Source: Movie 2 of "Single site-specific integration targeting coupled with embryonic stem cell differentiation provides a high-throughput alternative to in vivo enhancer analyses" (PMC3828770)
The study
The authors insert a single copy of a reporter (enhancer of interest, Hsp68 minimal promoter, Venus yellow fluorescent protein) at the Hprt locus of mouse HM-1 embryonic stem (ES) cells, differentiate the cells into embryoid bodies (EBs), and follow reporter expression in living cells.

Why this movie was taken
It belongs to a set comparing untargeted HM-1 cells, the Hsp68/Venus control with no enhancer, and lines carrying candidate heart enhancers mm75 or mm77. This one should be the Hsp68/Venus control: a live EB at day 14 of cardiac differentiation (hanging drops, then plated at day 7), chosen as spontaneously beating. Left: bright field. Right: fluorescence of the same sample, shown in green, reporting Venus. Time-lapse; frame interval and scale are not stated.

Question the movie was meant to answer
What movement is visible in the EB, and what, if any, reporter fluorescence is seen and where, relative to that movement?

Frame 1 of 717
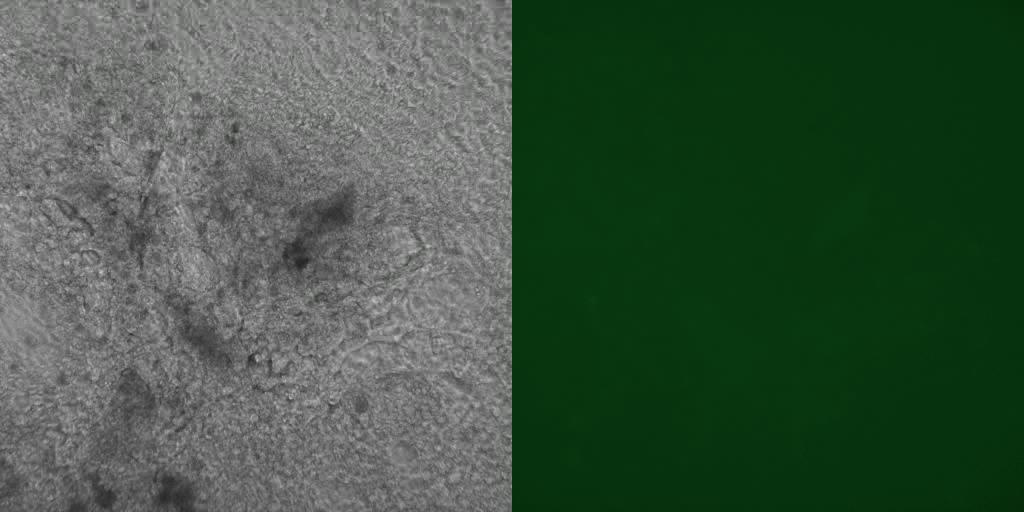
An embryoid body is a mixed tissue grown from ES cells, in which some mesodermal cells become cardiomyocytes. In such cultures generally, spontaneously active cardiomyocytes fire calcium transients that drive actomyosin shortening. Gap junctions spread excitation between them, so a patch beats together and tugs on non-contractile neighbours.

Here every cell should carry one Hsp68/Venus copy at Hprt, a locus permissive for transcription. The minimal promoter can assemble transcription machinery but should fire little without an enhancer. The control therefore asks whether becoming beating heart muscle, or the Hprt site itself, is enough to switch Venus on. If it is not, Venus in the mm75 or mm77 lines can be credited to the enhancer.

At this moment the plated body has spread into a crowded, uneven sheet, with dense opaque clumps, probably piled-up or dying cells, and a smoother, flatter outgrowth to one side. Cardiomyocytes cannot be identified by texture, and a single frame cannot show beating. Venus is not convincingly detectable. A very weak haze lies over most of the granular tissue as well as the central and lower clumps, less than a tenth brighter than the flat outgrowth, with one faint speck in the granular flank. Thick tissue could produce this by autofluorescence, and no cell or patch stands out as expressing the reporter, though weak expression below detection remains possible.

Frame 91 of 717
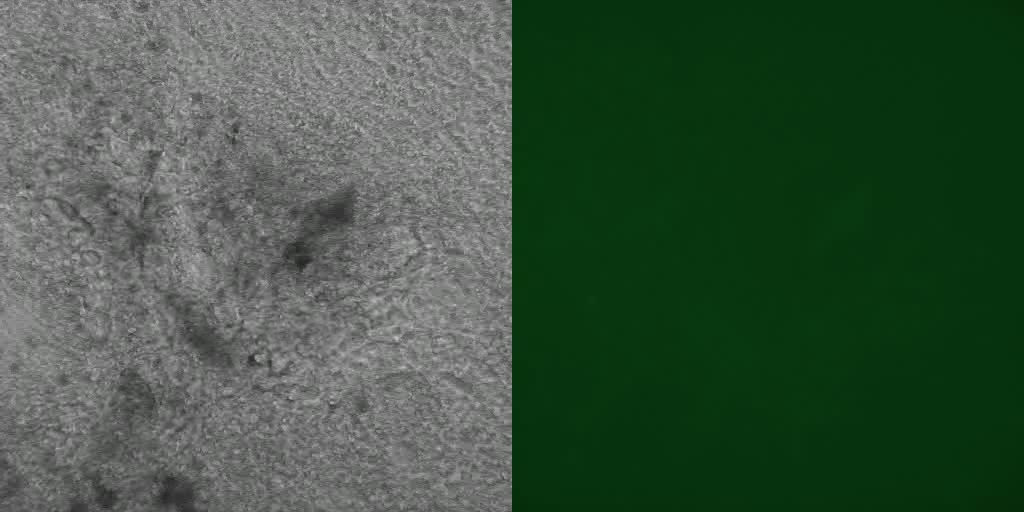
The embryoid body is beating. Its granular flank and the tissue around the dark streak repeatedly jerk toward a common area beside the lower clump, then spring back within a few frames, while the refractile cells on the other side of that clump are drawn in from the opposite direction. At least six such pulls appear by frame 91, for example at frames 73 and 89. Brief shortening with full recoil and convergence from two sides is what coupled cardiomyocytes pulling on an elastic sheet would produce. Drift would move the whole field, but the flat outgrowth and the central clump stay still. The excursion is tiny, around a thousandth of the field's width, so the muscle is probably weak, small or working against stiff neighbours. The margin of folds beyond the central clump is tugged too, often in different frames from the flank.

Venus is still not convincingly detectable in the moving tissue or elsewhere. The haze covers moving granular tissue and the motionless central clump at similar strength, so it does not single out the contracting cells. The minimal promoter therefore appears off, or below detection, in the region that beats.

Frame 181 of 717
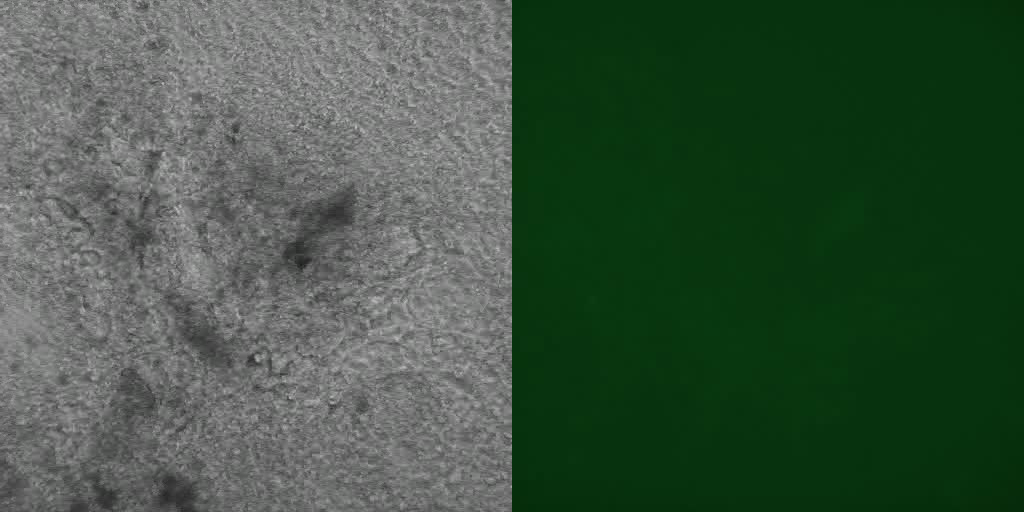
The embryoid body keeps beating: the granular flank is caught pulled at least seven times between frames 91 and 181, with the tissue around the dark streak joining it strongly at frames 137, 145 and 161. Each pull lasts at most two or three sampled views and the tissue returns to its resting shape, as at frame 181. Such rapid, repeated recoil means the cardiomyocytes twitch and relax fully; they do not hold a sustained contraction, and nothing migrates or spreads. The intervals look uneven, but the views are too sparse for each twitch to tell a truly irregular pacemaker from a regular one sampled at different phases.

Venus would not be expected to flicker with these beats. It is generally a stable protein that accumulates over hours of transcription and does not follow each calcium transient, so an expressing cardiomyocyte should glow whether contracted or relaxed. No such cell or patch appears in the twitching tissue. The weak haze still overlies the granular tissue and both clumps alike, which fits autofluorescence of thick or dying material, although very weak promoter leak cannot be excluded.

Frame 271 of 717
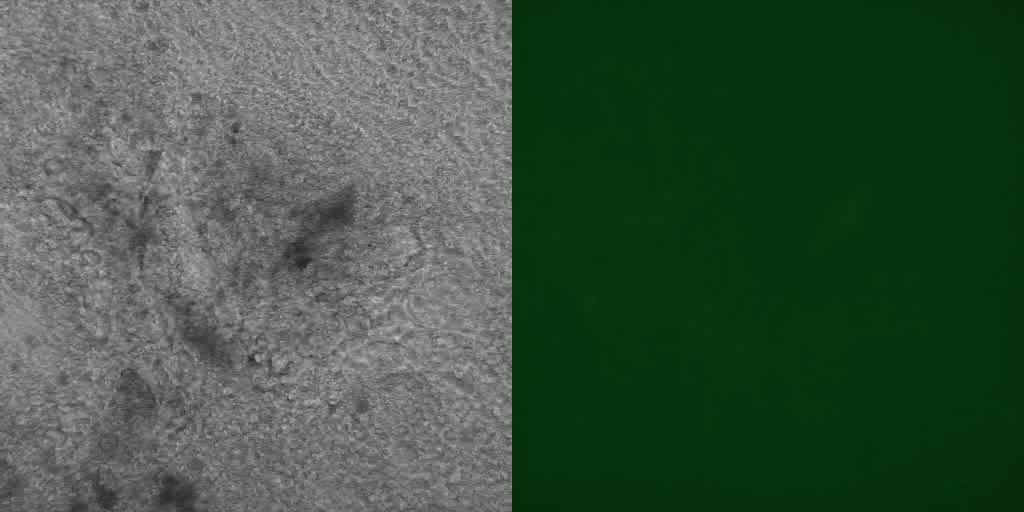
The beating embryoid body does not pull everywhere at once. The granular flank jerks first in several sequences, and the folded margin beyond the central clump follows about six frames later, as at frames 187 then 193; at frames 211, 217 and 223 the pull appears in the flank, then around the dark streak and lower clump as well as the margin, then again in the margin. Excitation spreading through a poorly coupled, winding strand of cardiomyocytes could stagger contraction like this, as could separate pacemaker areas. The order is not secure, because sparse views may catch successive beats at successive phases and so make a wave seem slow or even reversed. Frame 271 again shows the tissue at rest, with no slow rearrangement.

Venus still rises above background in no distinct cell or patch. The haze over the granular tissue has begun to fade slightly, probably through photobleaching, and the still central clump remains as bright as any moving area. The weak signal therefore does not mark contracting muscle specifically, and autofluorescence remains the likelier source.

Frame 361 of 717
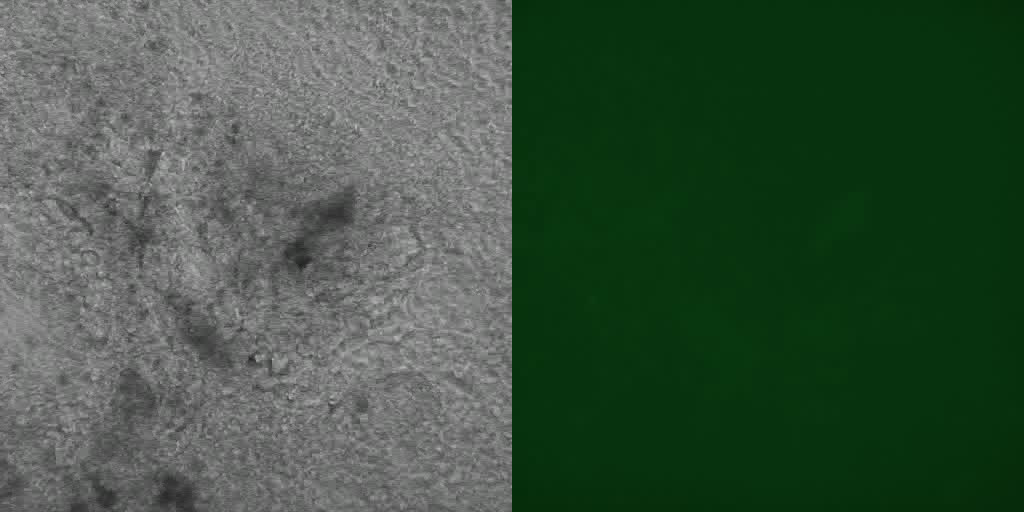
The embryoid body is caught in mid-beat at frame 361. The granular flank is drawn along its length and the tissue around the dark streak is pulled sideways toward it, although both were at rest at frame 357. The flat outgrowth and central clump do not shift, so local muscle shortening explains the change and drift of the dish does not. The pull extends a similar, very small distance to earlier ones, and the flank has been caught contracting at least seven times since frame 271. At frames 331, 347 and 361 the folded margin is quiet during the flank's pull, while at 313 and 323 it moves with the flank nearly at rest, so the two areas still shorten at different moments.

Venus remains without any distinct expressing cell or patch. The haze is now fading everywhere and has nearly left part of the granular flank, the tissue that moves most. A bright, accumulated reporter pool in cardiomyocytes would have given the opposite pattern. This fits a minimal promoter near silent at Hprt even in beating tissue, with the residue probably autofluorescence, though a low leak could look the same.

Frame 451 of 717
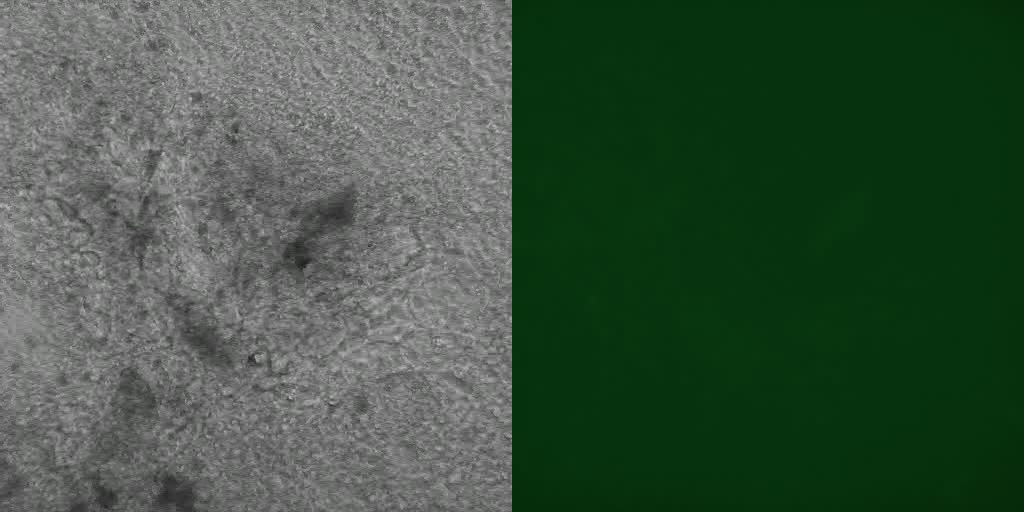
The embryoid body is caught contracting again at frame 451. The granular flank and the tissue around the dark streak shift together toward the area beside the lower clump, while the refractile cells on that clump's other side are drawn slightly toward it. Opposing movements that meet point to a shortening focus near there, with passive neighbours dragged in; the flank was at rest four frames earlier. The refractile cells are therefore probably towed by nearby muscle, though their own contraction is possible. Pulls recur through this interval in both the flank and the folded margin, with no lasting change of shape, so the cardiomyocytes relax completely between twitches.

Venus is absent from this focus as a distinct signal. The haze over the lower clump and granular tissue keeps weakening, and it is no stronger than over the motionless central clump. Cardiac differentiation to the point of rhythmic twitching has thus not visibly activated the Hsp68 promoter at Hprt, although no marker here proves which individual cells are cardiomyocytes.

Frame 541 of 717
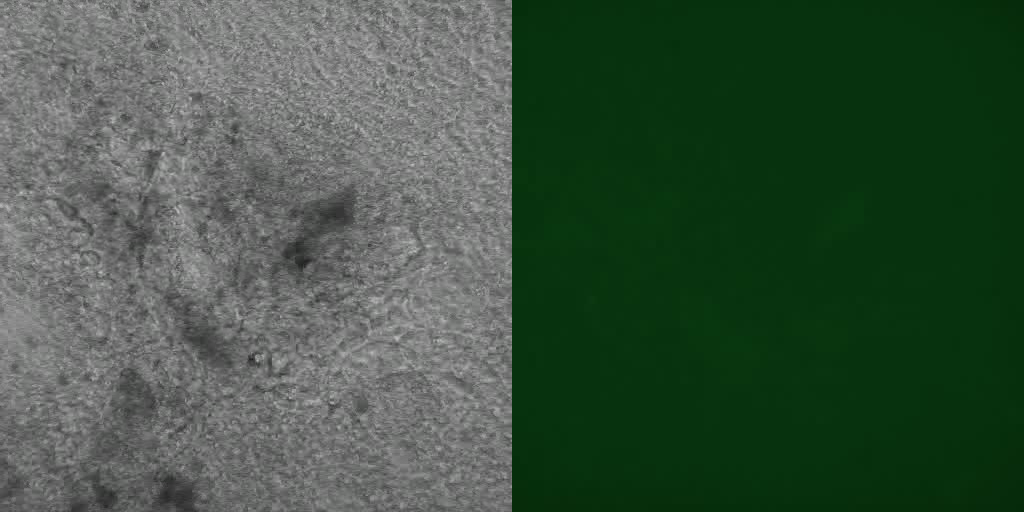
The embryoid body goes on beating and is again caught contracted at frame 541, when the granular flank and the tissue near the dark streak are displaced together while the outgrowth and central clump stay put. The flank is caught pulling about every ten frames over this interval. In several cycles the folded margin follows some six frames later, as at frames 461 then 467, 475 then 481, and 491 then 497. The repeated order suggests that one excitation reaches the two areas at different moments, or that two areas fire in a fixed phase relation; sparse sampling still leaves the true direction and delay open. Coupled cells are the simplest reason for so consistent a pattern.

Venus remains without a distinct expressing cell or patch. The haze has retreated toward the thickest places, including the elongated central clump and the lower clump, as weaker parts fade below detection. Because the central clump does not twitch, the haze follows dense material more clearly than contractile activity. That favours autofluorescence or scatter, though many stacked cells could also sum a very weak promoter leak.

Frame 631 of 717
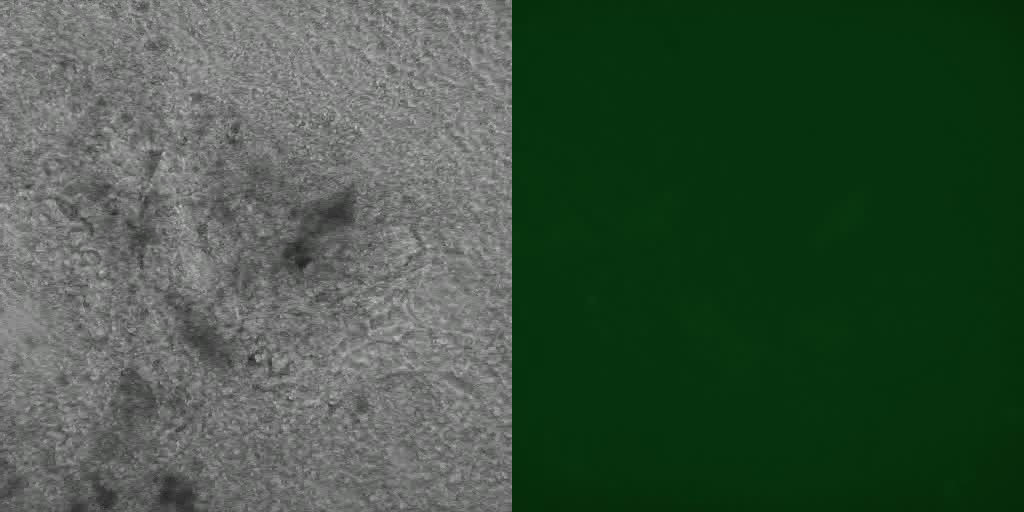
The embryoid body continues its brief twitches, and frame 631 happens to fall between them, with the tissue relaxed. The flank's pull at frame 541 is followed at 547 by movement of the refractile cells and the folded margin, and the same staggered order returns at 569 then 575, 583 then 589, and 599 then 605. The excursion has not visibly grown or declined since the start, so over this recording the cardiomyocytes neither tire nor strengthen, and they do not remodel the tissue around them.

Venus still marks no distinct cell or patch, and the residual haze over both clumps and the densest granular tissue is weaker than at the start. If this movie spans only seconds to minutes, as is likely for recording beats, even an active promoter would add little mature Venus. The useful evidence is the lack of accumulated Venus after 14 days of differentiation: expressing cells should already be bright, including those in the tissue now seen to twitch. This fits an Hsp68 promoter nearly silent at Hprt without an enhancer, though detection sensitivity remains unknown.

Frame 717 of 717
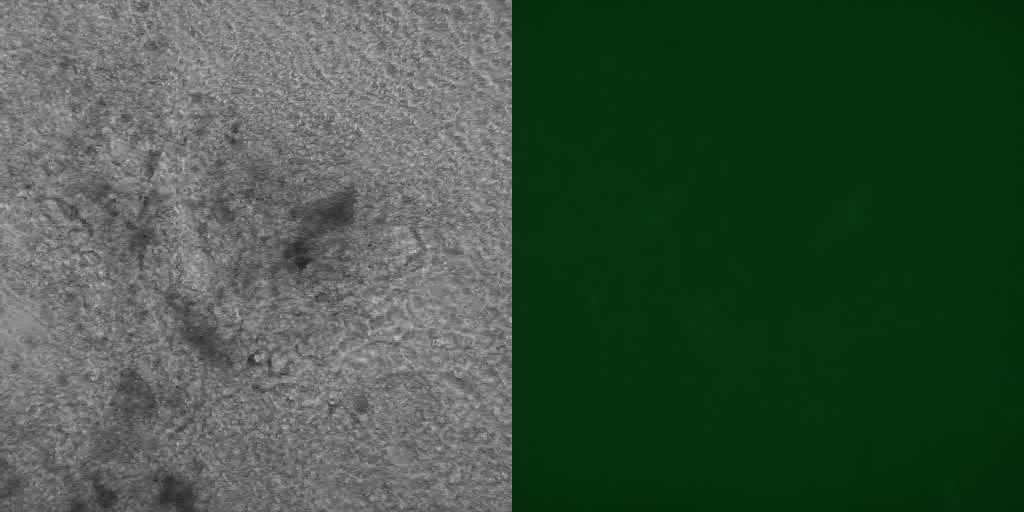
The embryoid body ends the movie still beating, caught in contraction at frame 717: the granular flank and the tissue around the dark streak are pulled toward the area beside the lower clump, although they were relaxed at frame 713. Repeated flank pulls precede this one, and the folded margin again moves in different frames, as at 635 then 641 and 649 then 655. Through all of this the flat outgrowth and central clump stay in place, so the contractile region is local and its pull is absorbed within the granular sheet and its folded edge.

Venus still marks no distinct cell or patch. Faint haze survives over the central clump, the lower clump and dense tissue near the dark streak, at roughly half its first strength or less. The untargeted HM-1 body in this set, which has no Venus, shows a similarly weak haze over its own opaque clump and a similar bright speck, so autofluorescence is the simplest source. If this is the control line, 14 days of differentiation left Hsp68 near silent at Hprt without an enhancer, including in tissue that beats, though a leak weaker than the background could still be hidden.

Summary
An embryoid body is mixed tissue in which some ES-derived cells become cardiomyocytes. In such cultures generally, calcium transients trigger actomyosin shortening, and gap junctions spread the beat. If this is the control line, each cell carries Hsp68/Venus at Hprt, testing whether the minimal promoter stays quiet without an enhancer during cardiac differentiation.

The body is a crowded sheet with opaque clumps, refractile cells and a flatter outgrowth. It beats throughout. Its granular flank and the tissue around the dark streak repeatedly jerk toward the area beside the lower clump and recoil within a few frames, and the folded margin beyond the central clump is tugged too, often about six frames later. The pulls move tissue only about a thousandth of the field's width. Frames 361, 451, 541 and 717 are caught mid-beat; frames 91, 181, 271 and 631 are at rest. The outgrowth and central clump stay still, and nothing migrates or reorganises. Venus marks no distinct cell at any time. A very weak haze over the granular tissue and clumps fades, probably by photobleaching, until it survives mainly over the densest places.

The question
The movie answers it. Movement is small, local and repeated: brief pulls with full recoil in the granular flank, around the dark streak and lower clump, and at the folded margin. Venus is not convincingly detectable in that tissue or elsewhere. The haze covers both moving tissue and the motionless central clump, and the untargeted HM-1 body, which has no Venus, shows a similarly weak haze over its opaque clump, so autofluorescence is the likely source. By contrast, the mm75 and mm77 bodies show bright Venus in areas that largely overlap their moving tissue. The result fits an Hsp68 promoter near silent at Hprt even in beating tissue. A leak below the background cannot be excluded, no cardiac marker identifies the cells, and the beat rate cannot be given because the frame interval is unknown.

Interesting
First, flank and margin contract out of step: of 47 margin pulls detected, 30 came six frames after a flank pull began and almost none together with one. Slow conduction through a winding strand or two linked pacemaker areas could explain this, but sparse views may be catching successive beats at successive phases, so even the direction is uncertain. I am confident of the stagger, not of its cause. Faster imaging with a calcium dye, with and without a gap-junction blocker, would test it.

Second, the haze is as bright over the still central clump as over moving tissue, yet dark clumps at the field's edge show little. The central clump might contain more autofluorescent dying cells or weak promoter leak; uneven illumination could also explain it. Confidence is low. Spectral imaging, a viability dye and HM-1 bodies at identical exposure would separate these.

Third, the pulls converge beside the lower clump, while the refractile cells and folds are drawn toward it. They could be passive tissue towed by muscle or contain cardiomyocytes of their own. I am fairly sure of the convergence, but not of which cells generate the force. Staining for cardiac troponin T, PECAM1 and vimentin, registered to a map of the motion, would help.

